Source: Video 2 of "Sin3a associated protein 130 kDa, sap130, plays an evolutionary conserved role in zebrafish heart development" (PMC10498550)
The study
The authors examine the zebrafish genes sap130a and sap130b, whose mammalian counterpart encodes a protein of the SIN3A/HDAC chromatin-modifying complex, using mutants to ask what each gene does in the embryonic heart.

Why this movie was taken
It belongs to a set of live recordings of ventricular contraction in anaesthetised embryos at 48 hours post fertilization, used to measure heart function. The set covers control embryos and maternal-zygotic sap130a or sap130b mutants; the file has no caption or label, so which genotype this one shows is unsure. The myl7:EGFP transgene labels the heart with green fluorescent protein, shown here in grey. One panel, from a light sheet microscope, with the agarose-embedded embryo positioned in lateral view. The methods give 100 frames at 50–75 frames per second, so roughly 1.3–2 s if played as recorded; the exact rate and scale for this file are not given.

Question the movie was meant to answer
How do the size and shape of the ventricle change through the contraction cycle in this embryo?

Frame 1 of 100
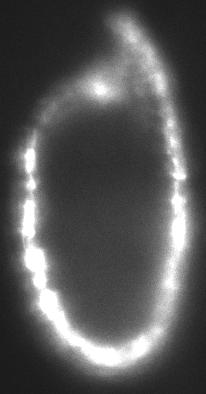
The ventricle of a two-day-old zebrafish heart is cut here in optical section, and it appears relaxed and filled, at or near end-diastole, though one frame cannot fix the phase. Its myocardium forms a thin, smoothly bowed wall around a wide, elongated lumen. Cardiomyocytes carry the EGFP because the myl7 promoter, from a cardiac myosin light chain gene, is active in them; blood, endocardium and cardiac jelly are unlabelled, so the dark interior is not all blood space.

At this age the myocardium is known to be a single layer of cardiomyocytes lined by endocardium, before trabeculation starts at about 55–60 hours [PMC11234374]. The bright beads joined by thinner stretches along both flanks probably mark individual cell bodies, and the rounded closed end is probably the apex. At the opposite end, the overlapping, blurred walls probably lead toward the atrioventricular canal or outflow tract, but this plane does not distinguish them.

Normally, atrial contraction tops up the ventricle, then an action potential spreads through gap junctions, calcium triggers the sarcomeres, and the shortening wall ejects blood. The movie tests how far that shortening narrows the chamber, and whether losing a sap130 gene weakens it. The genotype here is unknown, so this outline alone cannot be called normal or mutant.

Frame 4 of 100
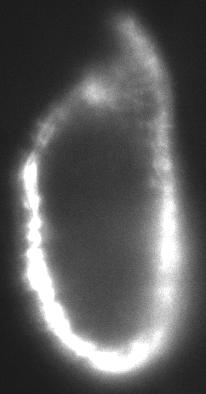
The ventricle completes its filling and then probably enters systole. In the first frame step it lengthens as the apex edges outward, the lumen keeps its area and the flank below the bright spot near the base is at its thinnest, as if stretched by a last inflow, probably from the atrium, which is not visible. That supports the earlier end-diastolic reading. The cardiomyocytes then begin to shorten: the mid-chamber lumen narrows by a little over a tenth and the basal part by nearly a fifth, while the apex stays close to its outermost position. Early emptying in this plane therefore comes from the sides closing in rather than from the long axis shortening.

On the flank below the spot, the beads slide toward the apex much farther than the apex itself moves. They crowd together and the band thickens again by frame 4, as expected of shortening cells of constant volume pulled by neighbours through their junctions; the slide itself may partly reflect stretch of the thin basal segment or rotation of the wall. The opposite flank moves inward most but also blurs, and its basal part broadens into a mottled sheet. There, the heart is probably twisting or shifting so that the wall is cut obliquely, so its apparent thickening is not reliable.

At the stated frame rates this took about 40–60 ms. Ejection itself is not visible because blood is unlabelled.

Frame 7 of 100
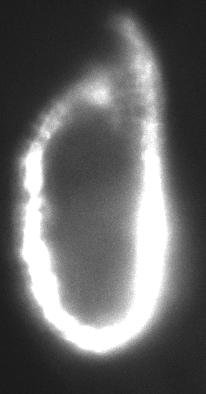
The ventricle is now well into systole, and its cardiomyocytes are shortening along the chamber as well as around it. The mid-chamber lumen narrows by about another fifth, and the apex, nearly still before, is drawn toward the base, fastest in the last frame step, while the bright basal spot barely moves. The base therefore probably acts as the anchor, held by the heart's attachments to the vessels and atrium.

Beads on the flank below that spot merge into a thicker band whose outer edge hardly shifts, so thickening there encroaches mainly on the lumen. The opposite flank, patchy before, fills into a continuous, sharper-edged band. Cell crowding probably contributes, but so could wall rotating into the plane. Saturation and glare exaggerate both thickness and brightening, and 40–60 ms is too short for new EGFP synthesis. The basal segment beside the spot stays thinner and dimmer, which could mean weaker shortening or simply a different cut through the wall.

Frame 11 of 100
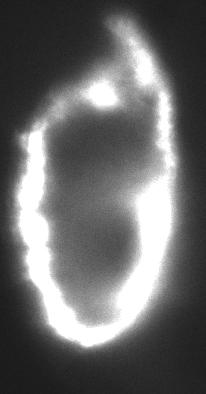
The ventricle finishes contracting and begins to reopen, base first. Between frames 7 and 9 its cardiomyocytes narrow the mid-chamber lumen by about another tenth and draw the apex further toward the base, so the cavity in this plane is smallest near frame 9, the best estimate of end-systole. From frame 9 to 11 the basal half widens by about a fifth, mainly because the basal part of the flank opposite the bright spot moves outward, while the apical end stays nearly closed and the lumen tapers more sharply above the apex. The cardiomyocytes near the base may be relaxing first, or blood displaced from the apical end may be stretching them. Activation is known to reach the ventricle through the atrioventricular canal and then cross it rapidly [PMC4161048], so earlier basal relaxation is plausible. A twisting heart could also produce this pattern in one plane.

Twist probably contributes. Within a frame or two after end-systole, the opposite flank divides into a thin basal wall and a thick apical one with a shoulder projecting into the lumen, too abruptly for thickening alone. This weakens cell crowding as the main cause of its earlier thickening. The basal spot brightens in place, probably as canal or outflow myocardium enters the plane.

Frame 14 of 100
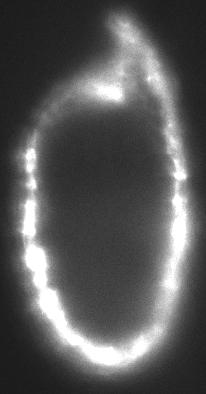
The ventricle is now in diastole: its cardiomyocytes are letting go and the chamber is refilling. The mid-chamber lumen widens by about half, mostly in the first frame step, and the apex swings back away from the base through frame 13 and then slows, while the basal spot stays almost fixed, again acting as the anchor. Known relaxation mechanisms are calcium uptake into the sarcoplasmic reticulum and cross-bridge release; elastic recoil and incoming blood probably then stretch the wall, but the atrium's contribution cannot be seen here.

The apical half opens after the base, which fits the suggested base-first relaxation. The opposite flank loses its shoulder first; the flank below the spot stays thick for one more frame, then thins into separate beads with its outer edge nearly still. That reversal supports cell shortening and crowding there, although twist may contribute, especially opposite. The haze in the lumen also fades, probably because walls above and below the plane are moving apart.

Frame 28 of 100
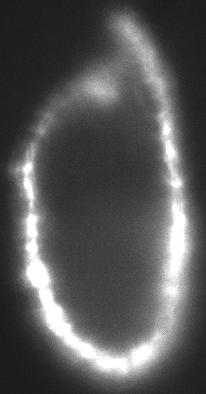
The ventricle completes one whole beat rather than many: it finishes filling, contracts, relaxes and refills, so the current frame again shows late diastole. At the end of filling it lengthens slightly as the apex moves outward. From frame 16, when it is longest, the mid-chamber lumen narrows by about a third by frame 22, while the cavity shortens by under a fifth and the outer base-to-apex distance by only about a tenth; most of the closing in this plane therefore comes from the flanks.

End-systole falls near frame 22. By frames 23–24 the apical shoulder returns while the basal half is already opening, as at frames 10–11. Base-first opening is thus a repeatable feature of this heart, though twist could still produce it. The basal spot also dims in filling and brightens at end-systole again, which supports tissue moving through the plane. Beads separate again and the wall thins, showing reversible deformation with no obvious loss of function between beats.

Two end-systoles 13 frames apart would mean about 230–345 beats per minute at the stated rates. Embryos of this age are known to beat at about 120–150 per minute between 24 and 28.5 °C [PMC5747520], so the file's real frame interval is probably longer, unless this heart was unusually fast, for example through warming.

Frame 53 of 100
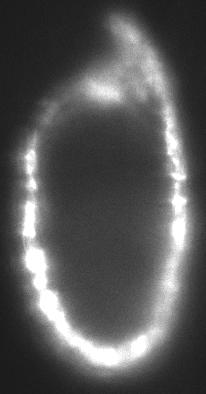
The ventricle has settled back into diastole after about two more beats, with no lasting change in its wall. The lumen is as wide as at frame 28, and the flanks have separated again into thin, beaded myocardium. The apex lies slightly nearer the base and the basal spot is brighter; both fit an earlier point in filling.

The latest beat is close to the first ones. Between frames 40 and 42 the apex moves outward while the lumen narrows slightly, so the chamber elongates, perhaps from late atrial filling or from early circumferential shortening. The cardiomyocytes then squeeze the mid-chamber to roughly 60–65% of its filled width by frames 47–48. By frame 50 the base has opened with the apical shoulder still present, and by frame 51 most of the width is regained, so relaxation is faster than contraction, although the apex goes on moving outward for a few frames after the width has recovered.

Matching phases at frames 40 and 53 again give a beat of 13 frames, so the rhythm is steady even though its rate in seconds remains uncertain. Steady beating does not reveal the genotype.

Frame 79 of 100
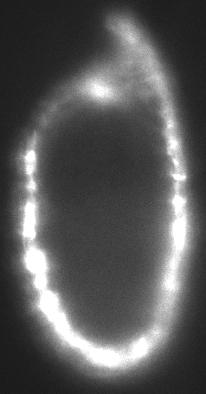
The ventricle has again relaxed and refilled, and its myocardium is essentially as it was at frame 53. The 26-frame gap fits two beats of about 13 frames. The same beads return in the same order along both flanks and around the apex, so the cardiomyocytes deform and recover without visibly changing neighbours or losing their attachment at the base. The apex lies very slightly farther from the base, probably because filling is a little more advanced.

The latest relaxation repeats the first beat's sequence. At frame 76 the base is open while the opposite apical wall still bulges inward; one frame later that shoulder is gone and the mid-chamber lumen is about a third wider, yet the flank below the basal spot is still thick. It thins into separate beads by frame 79, as the lumen widens by only about another tenth. The fast phase probably reflects falling active tension, elastic recoil and some twist, and the slower phase mainly filling. This repeatability argues against marked rhythm disturbance in the recorded beats, but does not identify the genotype.

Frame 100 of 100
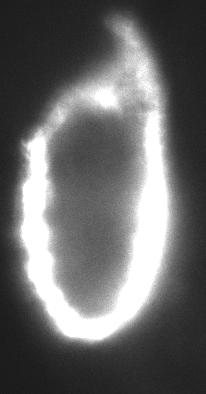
The ventricle ends the movie at about end-systole, nearly matching its contracted shape at frame 87, one 13-frame beat earlier. After refilling by frame 92, it elongates slightly at frame 93, when the apex moves outward. The basal part of the flank opposite the spot draws inward first, from frame 93 and almost completely by frame 96. The apex begins to retract only from frame 95 and makes more than half of its travel after frame 97. The two movements overlap, but the base leads by about two frames, which fits activation arriving at the atrioventricular end. The opposite wall, however, brightens and thickens from its apical half toward the base, so twist probably carries wall into the plane as well.

From frame 79 to 100 the mid-chamber lumen narrows by nearly 40% and the cavity shortens by about a sixth, while the outer outline shrinks only about a tenth each way. Much of the closing therefore comes from wall thickening inward, as expected of shortening cells, although saturation exaggerates it. The beat stays regular and strongly contractile in this plane, but stroke volume and genotype remain unresolved.

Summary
The ventricle works as a pump with a thin wall of electrically coupled cardiomyocytes. In general, activation spreads through gap junctions, calcium triggers sarcomere shortening, and calcium reuptake lets the wall relax and refill. Here the EGFP-labelled myocardium repeats that cycle every 13 frames: largest near frames 2, 15, 28, 41, 54, 67, 80 and 93, and fully contracted near 9, 22, 35, 48, 61, 74, 87 and 100.

At the end of filling the chamber lengthens slightly. In systole the flanks close in, base slightly ahead, and the apex is drawn toward the nearly fixed base, over about 7 frames. Relaxation opens the base before the apical half and restores most of the in-plane area in about 4 frames, after which the apex moves outward for 2–3 more. Beaded wall thickens into a band (frames 7, 100) and returns to the same beads (14, 53, 79), so deformation is reversible. Rhythm and excursion are steady. At 50–75 frames per second the beat means about 230–345 per minute, against a known 120–150 at 24–28.5 °C [PMC5747520], so times in seconds remain uncertain. The other four recordings of the set have longer beats, about 15–17 frames, but frame rates may differ between files.

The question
Partly answered. In this plane, the myocardium-bounded lumen narrows by about 40% at mid-chamber and about a third near the base, and shortens by roughly 15–20%, between filled and contracted states (frames 2 and 9; 15 and 22; 41 and 48). The ventricle therefore goes from a broad oval to a narrower, relatively longer one, tapering apically as the base reopens (frames 11, 24, 50). It regains width by frames 14, 53 and 79.

In-plane area falls by roughly 45%; because saturation exaggerates wall thickening, this is probably an upper estimate. Volume, ejection fraction and heart rate are not established, because twist probably moves tissue through the plane and both scale and frame rate are missing. Genotype cannot be inferred.

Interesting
First, the base opens while the apical wall still bulges inward (frames 10–11, 23–24, 50, 76). A comparable step between thick and thin wall appears around end-systole in the other recordings, most strikingly in Video 3, where the base widens while the apical wall is still thick, so it is not peculiar to this embryo. Relaxation may start at the atrioventricular end, or blood may shift within the chamber. The pattern is certain here, its cause is not. Volumetric imaging with a calcium or voltage reporter would separate delayed relaxation from twist.

Second, apical filling appears two-stepped: the inner edge of the apex jumps outward, pauses near frames 13–14, then makes a final push by 15, repeated in later beats; the outer edge only slows. The wall is thinnest and the in-plane area largest at that final push, which favours late atrial filling after elastic recoil, although early circumferential shortening could take over the elongation a frame later. I am moderately confident. Imaging the atrium and labelled blood cells together would test it.

Third, the basal segment beside the bright spot stays thin and dim while neighbouring wall thickens (frames 7, 100). It may be weakly contracting canal-associated myocardium, or wall cut differently. My confidence is low. Tracking labelled nuclei in three dimensions, with a canal marker, would measure regional strain and identify the tissue.

